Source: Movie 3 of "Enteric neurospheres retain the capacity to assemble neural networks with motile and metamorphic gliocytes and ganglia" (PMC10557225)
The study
The authors dissociate intestine from gestational day 14 mouse fetuses and grow the cells in one of two media, neurosphere medium (NSM) or self-renewal medium (SRM, containing retinoic acid, bFGF and IGF-1). Enteric neural stem cells are collected as spherical aggregates called neurospheres. They test whether these can build networks like those of the gut's nervous system.

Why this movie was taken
It is part of the live description of single neurospheres cultured in SRM. One neurosphere, the rounded aggregate in the centre, is grown adherently; the paper's adherent cultures use fibronectin-coated surfaces. Imaging is transmitted light on an automated microscope with a 10x objective. There is no fluorescent marker, so colours do not identify cell types. Single panel; one image every 3 min for 22 h, according to the caption. No clock or scale bar is visible in the frames supplied, and the time since seeding is not stated.

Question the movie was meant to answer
How do a neurosphere and its cells behave over time when grown adherently in SRM?

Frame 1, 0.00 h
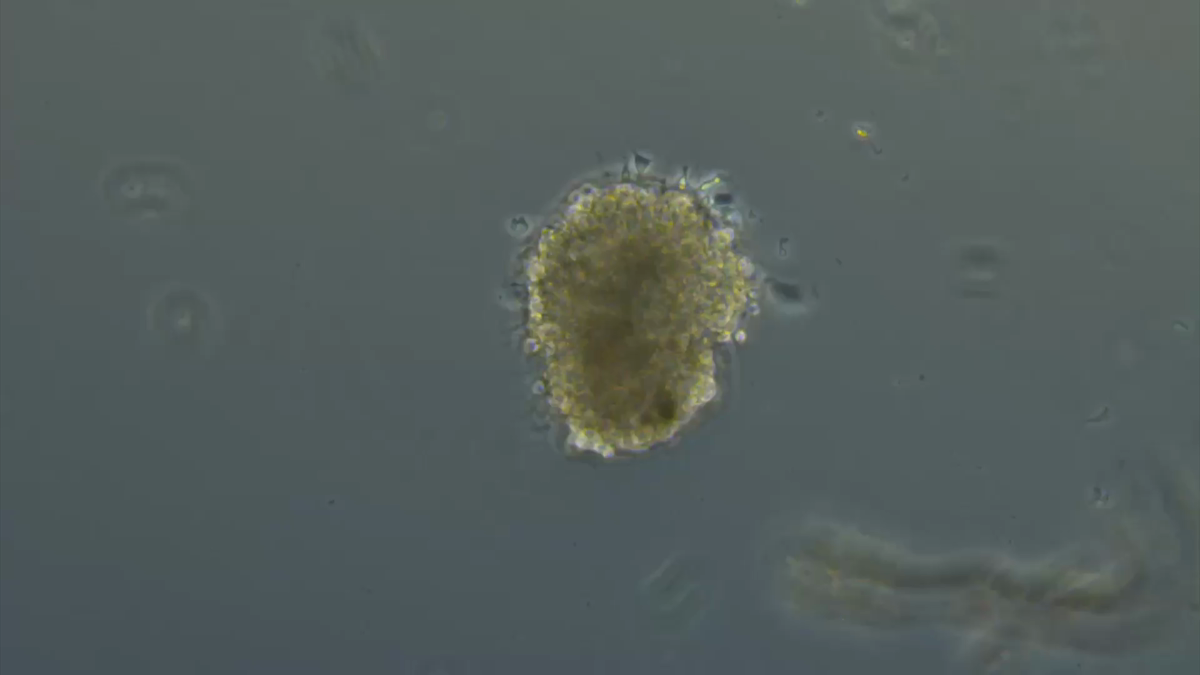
The neurosphere is a cluster of cells from fetal mouse gut, in which enteric neural crest-derived progenitors can divide and give rise to neurons and glia. It usually also holds progeny already differentiating, and such gut preparations can carry mesenchymal cells too; nothing here labels any of these types. In the embryo, crest cells colonise the gut by migrating through a fibronectin-containing matrix while staying in contact with one another, then condense into ganglia joined by nerve fibres. In the dish, cell-cell adhesion holds the sphere together while integrin binding to fibronectin should draw its outer cells onto the surface. The movie tests which wins in SRM, and whether cells then migrate, extend processes or build a network.

At this moment cohesion dominates. The sphere is compact and slightly elongated, with a core so many cells thick that it blocks most of the light, so darkness there is not by itself evidence of death. Round, bright-edged cells crowd its rim, loosely held and little spread. Attachment has probably begun, since a few darker, flatter cells and short projections lie against one upper flank and just beside it. The surrounding substrate is almost free of cells, with no halo of migrants and no fibre network yet.

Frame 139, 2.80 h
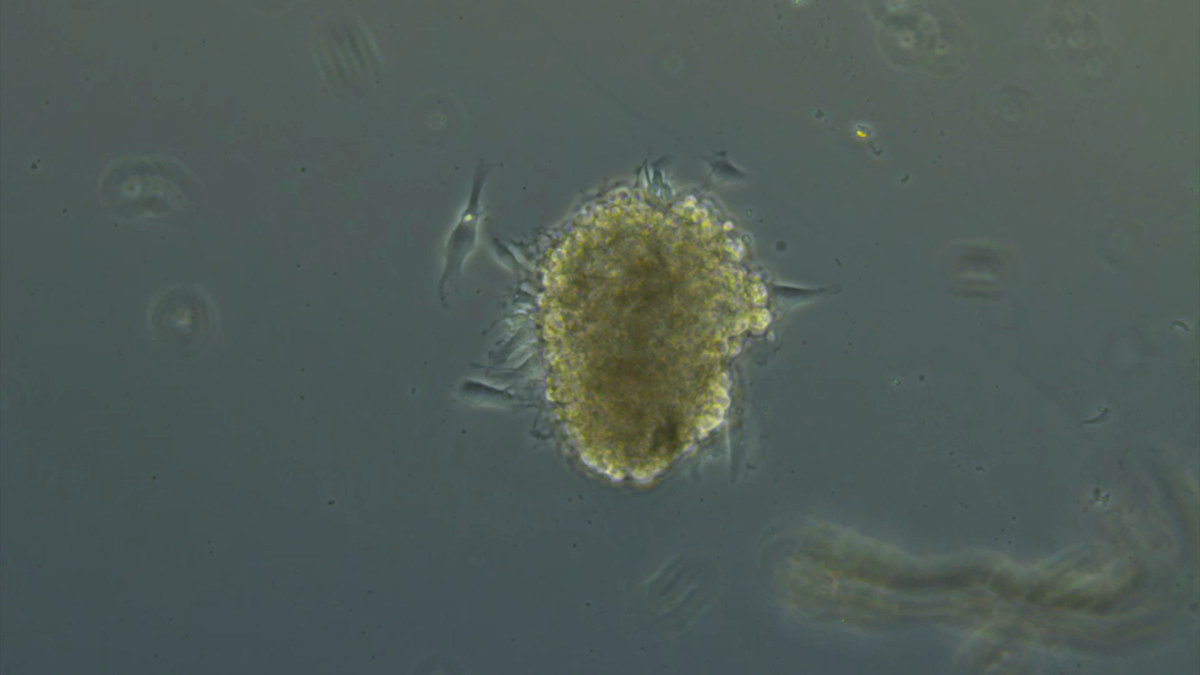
Outer cells of the neurosphere are switching from holding on to one another to gripping the substrate, and the first migrants are leaving. One round cell resting beside the rim flattens between about 0.9 and 1.4 h, becomes a bipolar spindle by about 2.3 h and now lies clear of the sphere. The flat cell on the opposite flank stretches a tapering process outward, which supports the earlier reading that attachment had begun. Another flat cell has emerged beyond the top.

Spreading is uneven. A fan of protrusions and elongated cells, mostly pointing outward, builds along the spindle's flank from about 1 h. Integrin engagement with fibronectin, driving actin protrusion and contractile traction, probably underlies this. Proliferation is unlikely to explain it, since existing cells change shape within an hour.

The core stays thick and cohesive, shifting only slightly, perhaps under uneven traction. The spindles could be crest progenitors, glia or mesenchymal cells. No neurite network is visible.

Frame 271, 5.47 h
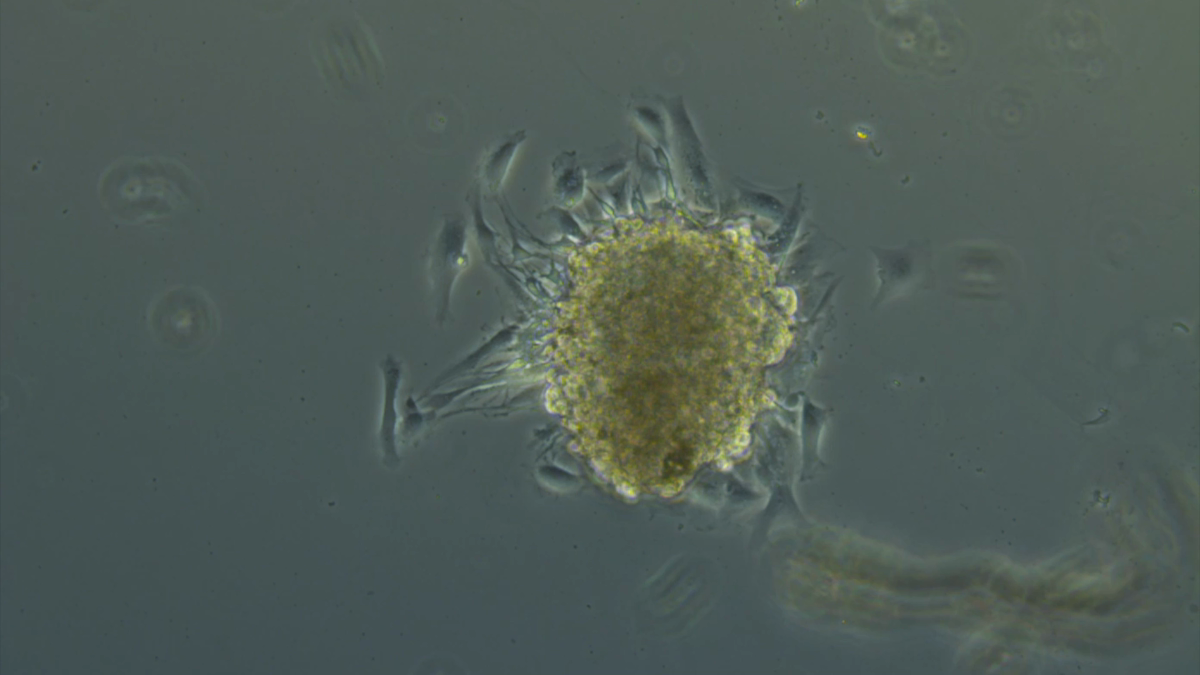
Emigration now comes from almost the whole rim of the neurosphere, so the substrate is permissive all round and the early one-sidedness was mostly a head start. Flat and spindle cells fan out from the top between about 4.1 and 5.5 h and also emerge along the lower flank and bottom pole, which were nearly bare before. The tapering cell on the far flank has pulled free by about 3.7 h, contracts to a compact body, then re-spreads farther out; its extension was therefore a migrating cell's protrusion, not a lasting neurite.

On the first flank, cells leave as a converging stream. Its lead cell turns sideways at the tip by 5.0 h while followers stay in line. This resembles the chain migration known for enteric crest cells, though mesenchymal cells could also stream. Contact repulsion probably helps point migrants outward.

The core widens by more than a tenth, keeps its length and loses its side notch. Rounding alone would shorten it, so traction by the attached rim is probably already spreading the base, while cohesion smooths the outline. Its centre also lets more light through than at the start, which fits a slight loss of height. Thin strands may be trailing tails or neurites.

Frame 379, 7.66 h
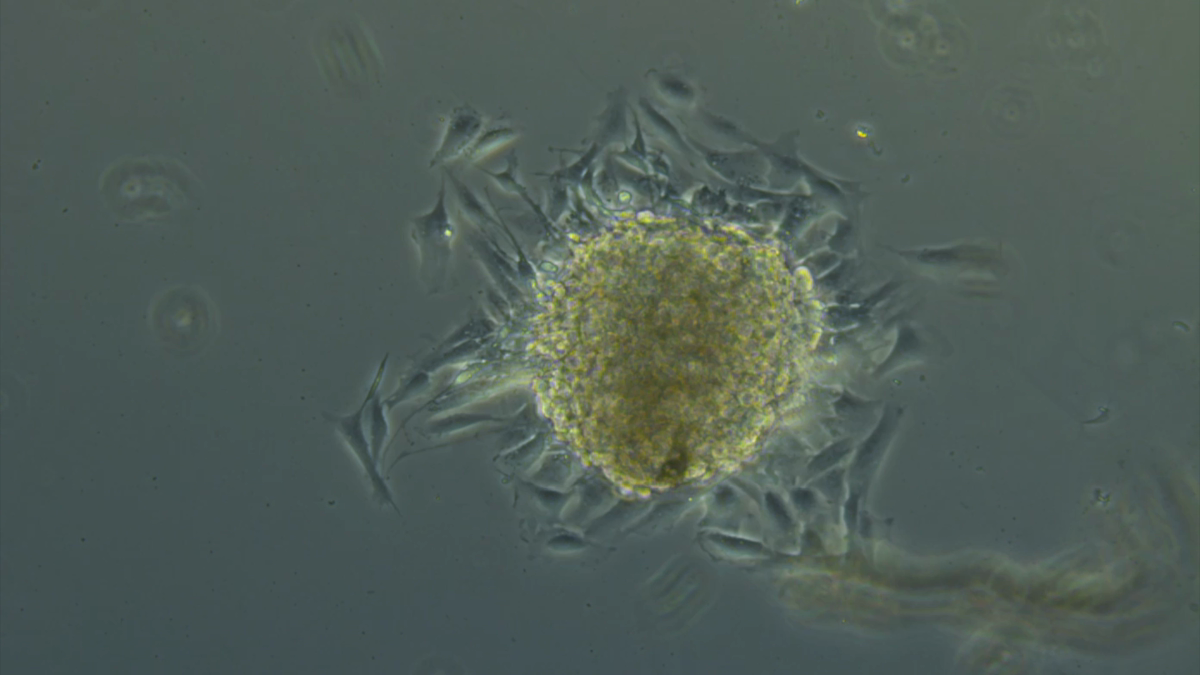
The neurosphere is now spreading as a whole while it feeds a nearly continuous skirt of migrants. The core widens by roughly a fifth without shortening, and its upper half lets more light through, so it is probably losing height as lower cells are drawn onto the substrate. One bulging round cell still clings to the far flank.

That flank and the lower pole, previously sparse, fill with flat and spindle cells, mostly after 6.2 h. So many cells in two hours point mainly to emigration, but division is now visible too. A migrant low on the far flank rounds up at about 5.75 h, elongates and pinches into two equal bodies by about 6.15 h. One daughter flattens at once, the other stays round and blebs until about 6.5 h, then spreads beside its sister by 6.7 h. A cell near the top also draws in at about 5.8 h but re-spreads as a single cell, so rounding by itself is not evidence of mitosis.

Leaders loosen from the crowd: two spindles at the stream's tip now lie side by side beyond it, and the isolated far-flank cell advances with its tail toward the core. Contacts look brief and changeable, not a fibre network.

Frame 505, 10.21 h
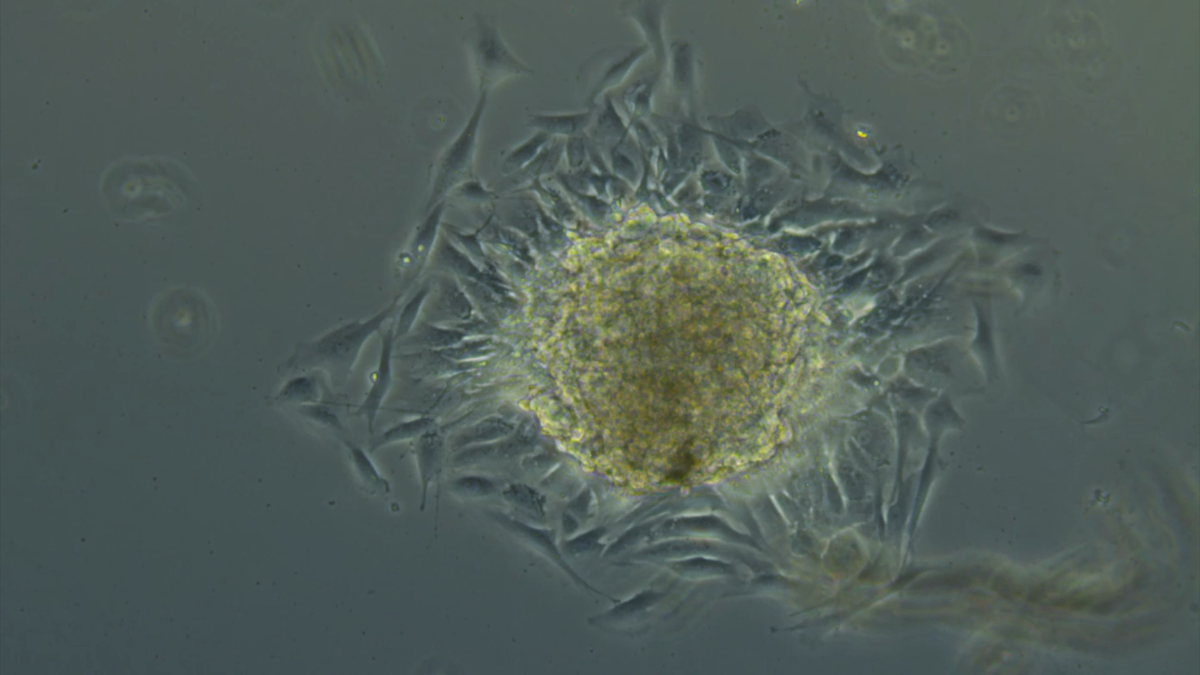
The migrating skirt has become the main site of expansion. Its front moves outward on nearly every side and overtakes the once isolated far-flank cell, while the core widens only slightly. The previous note's whole-sphere spreading has therefore slowed. The core is still feeding the skirt: its rim is more ragged, radial cells are densely packed against it, and the bulging round cell on the far flank flattens back into the rim at about 9.4 h.

Migrants are also rejoining one another. Along the upper first flank, spindles link end to end from about 9.4 h into a long string behind a broad leader, and newcomers join the stream's tip pair. This strengthens the chain-migration reading, but these are cell bodies, not a neurite network. Below the core, cells turn parallel to its edge, probably through crowding and contact guidance.

A skirt cell just outside the bulging one rounds up at about 9.2 h, stays spherical for some 40 minutes and cleaves at about 9.9 h into two daughters that flatten by 10.1 h. Cells that have left the core therefore still cycle and add to the skirt. Another migrant, near the lower first flank, rounds and blebs at about 8.0 h but re-flattens by 8.5 h as one cell against a neighbour that was already there, so it detached briefly rather than divided. Emigration probably still supplies most of the skirt.

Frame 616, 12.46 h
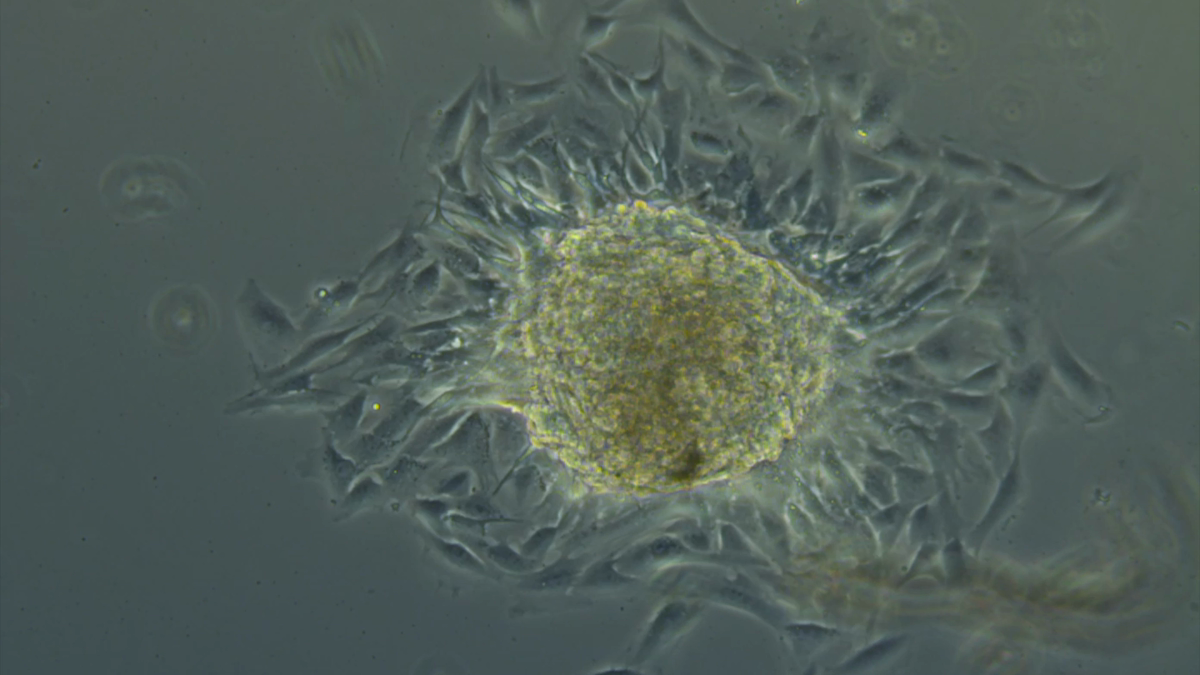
The skirt keeps expanding while the core's footprint hardly changes, so outward migration still outpaces whole-sphere spreading. The front advances on both flanks, several cells strike out beyond the lower pole, and the once-thin region above the far shoulder fills in. Emigration probably supplies much of this, but division adds cells close to the core: beside the far rim one rounded cell splits into two bright bodies at about 11.3 h, and near the far shoulder another rounds up at 12.1 h and is a pair by 12.2 h. Division probably explains both, although the first pair stays bright and lumpy for half an hour before it is lost among neighbours.

The string on the upper first flank proves temporary. Its leader draws in while a follower's thinning process still reaches its rear, the contact is lost between about 11.3 and 11.6 h, and the freed leader elongates and heads out of view as the followers shorten and are overtaken by the skirt. A link of some two hours that then fails weakens my chain-migration reading. In other work, quail vagal crest cells on fibronectin-coated plastic spread as a monolayer without chains, even with retinoic acid (PMC3661488).

Near the core, cells stay packed and radial; farther out many are broader or many-sided. The core develops a taut-looking strand bundle on its first flank by 11.3 h, then a pointed corner there, and a blunt point opposite, probably from traction by attached cells. No ganglion-like clusters or neurite network are evident.

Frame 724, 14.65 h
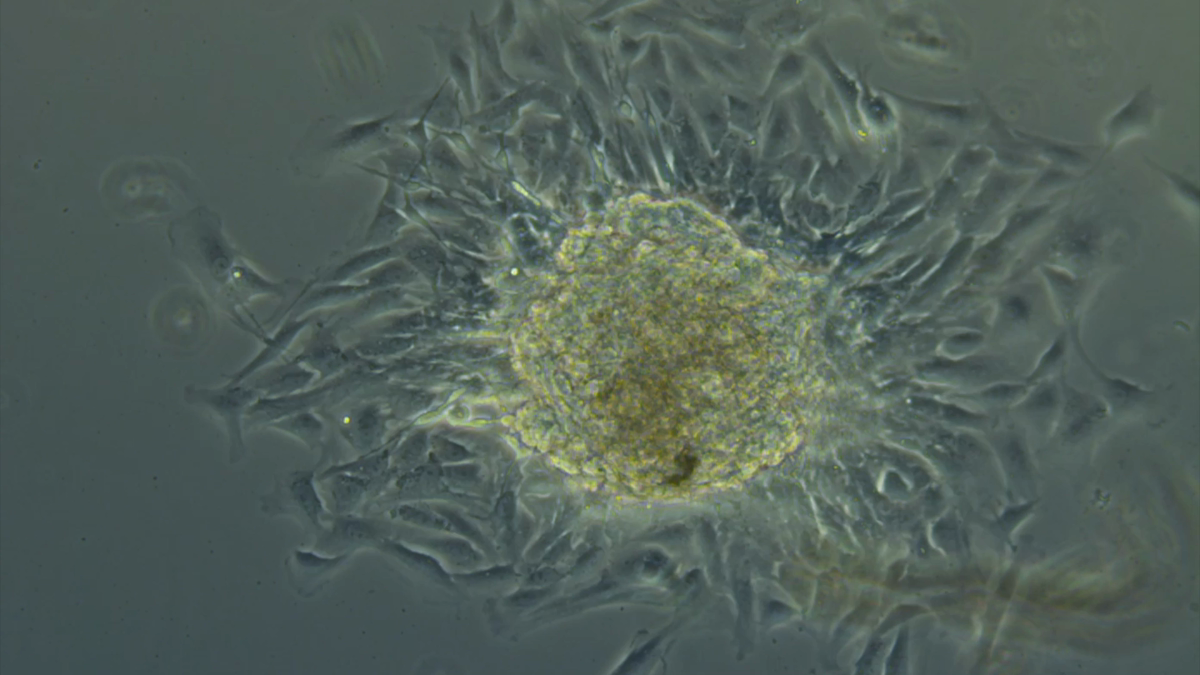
The skirt keeps growing at its edge while the core still barely changes footprint, so outward migration and spreading remain dominant. The front advances on both flanks, and at the upper first flank broad cells reach into bare substrate. Leaders also move beyond the rim: one on the first flank stretches outward, and another near the far shoulder drifts away from its neighbours.

A second kind of shape is now clearer. On the upper first flank, slim, bright-bodied cells with long, very thin processes lie among or over the flatter cells; a branched one stands out from about 13.5 h, and by 14.65 h several processes cross. They could be neurons or glia using flat cells as a substrate, or just stretched migrants. No stable network is shown.

The core's blunt far point smooths out, and the opposite strand bundle separates into discrete strands and elongated cells. That suggests local traction shifts as attached cells move out, and that the bundle was at least partly a cell stream rather than a fixed nerve-like tract.

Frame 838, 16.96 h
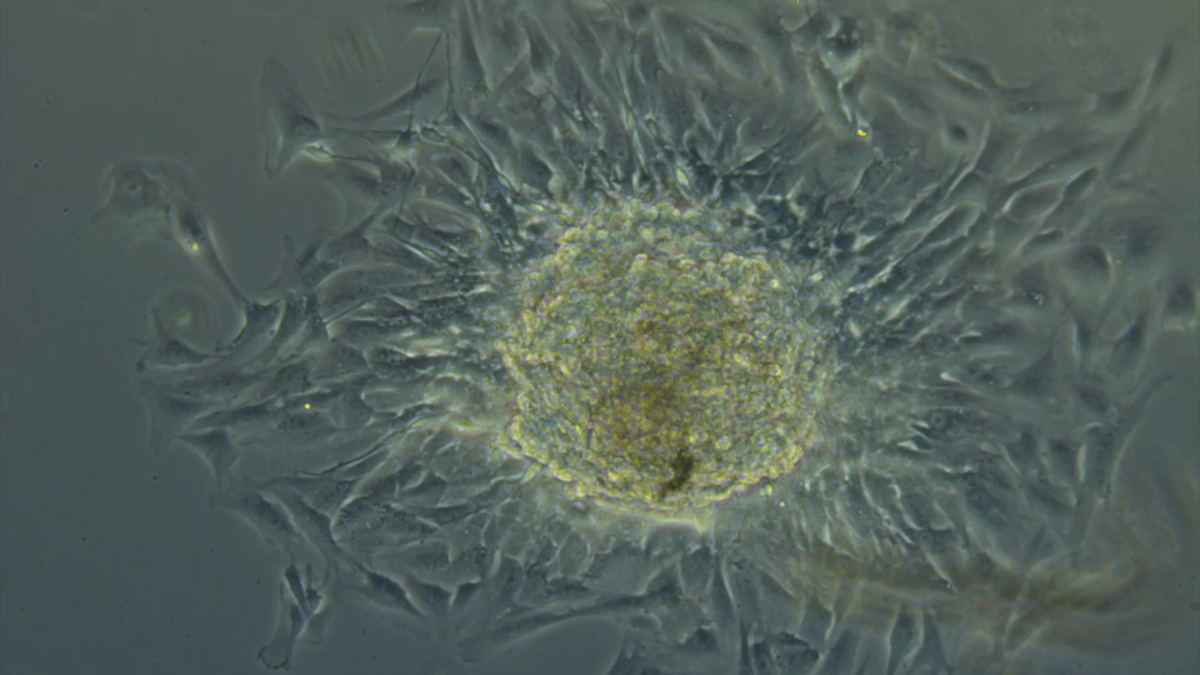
The core keeps thinning while it feeds the skirt. Its footprint stays within a few percent, with the lower edge creeping outward as the pointed corners on both flanks draw in, yet the dense central shadow fades as more light passes. The crisp upper rim breaks down from about 15.4 h and merges with tightly packed radial cells. The core is therefore probably losing height as its cells are drawn out, so a steady outline does not mean that it has stopped dispersing.

Slim cells now ring most of the core, including the formerly paler lower side, while broader cells lie farther out. Crowding probably aligns the inner ones. On the first flank, the remaining bright strands thin into separate cells, further weakening the nerve-tract reading.

The leading cell there advances with a broad, flat front. What looks like its long tail is probably a second cell, a spindle with its own thick body that bridges the leader and the skirt. Above it, another cell keeps a broad fan spread from about 15 h, and a slim, bright-bodied cell trailing thin processes lies against its rear from about 15.6 h. The fans look like migratory protrusions, although the slim cell's processes and those crossing nearby could be neurites. No ganglion-like clusters or stable network are evident.

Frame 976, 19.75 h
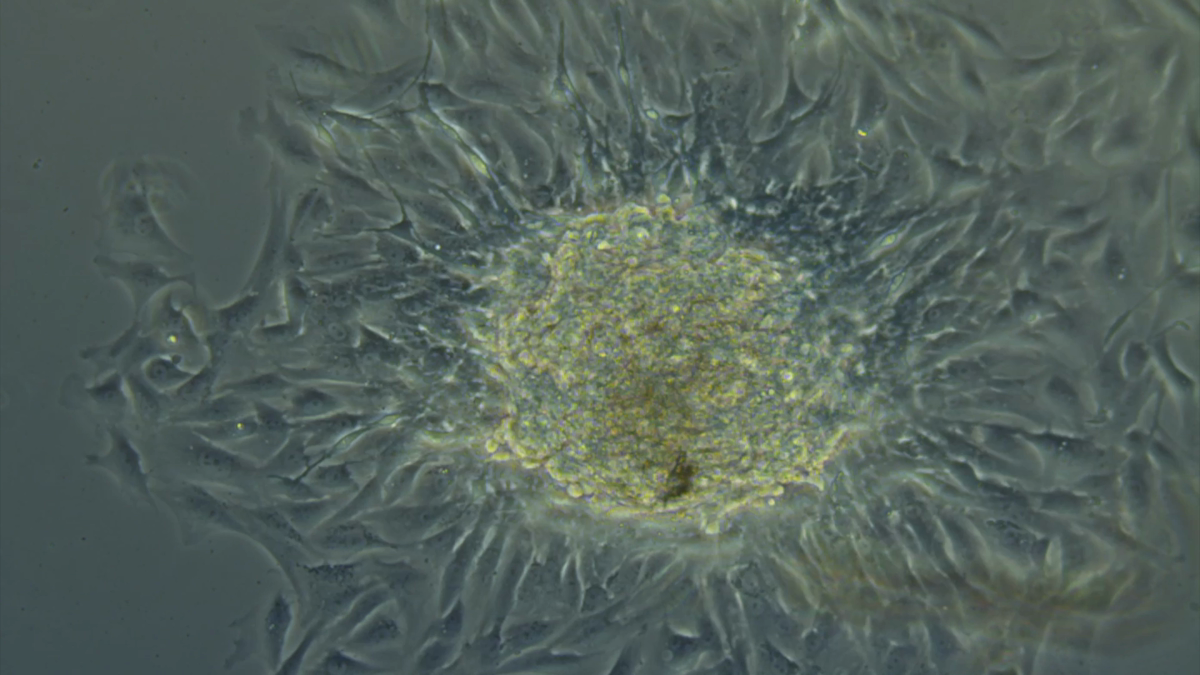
The neurosphere is settling into a slightly wider, less defined mound as its edge turns into skirt. The core gains only about a twentieth in both width and length, a little more light passes through it, and its rim on both flanks frays into wedges of cells. Cells at the base are probably pulled outward while those above settle into the space, so cohesion slows dispersal without stopping it.

The skirt also catches up with its leaders. The fanned cell at the upper first flank is absorbed into the advancing front. Below it, the foremost flat cell barely gains ground. The spindle bridging it to the skirt slides back toward the neurosphere, lets go by about 19.3 h and packs in among its neighbours, so the bridge was a temporary contact between two migrants rather than a neurite. It also shows that migrants can reverse and are not driven only outward.

In the upper first flank, slim bright cells keep long, thin processes, and a small branched one holds its place from about 17.4 h while flat cells shift around it. That persistence modestly favours neuron- or glia-like cells, but without markers stretched migrants remain possible. No ganglion-like clusters or stable network appear.

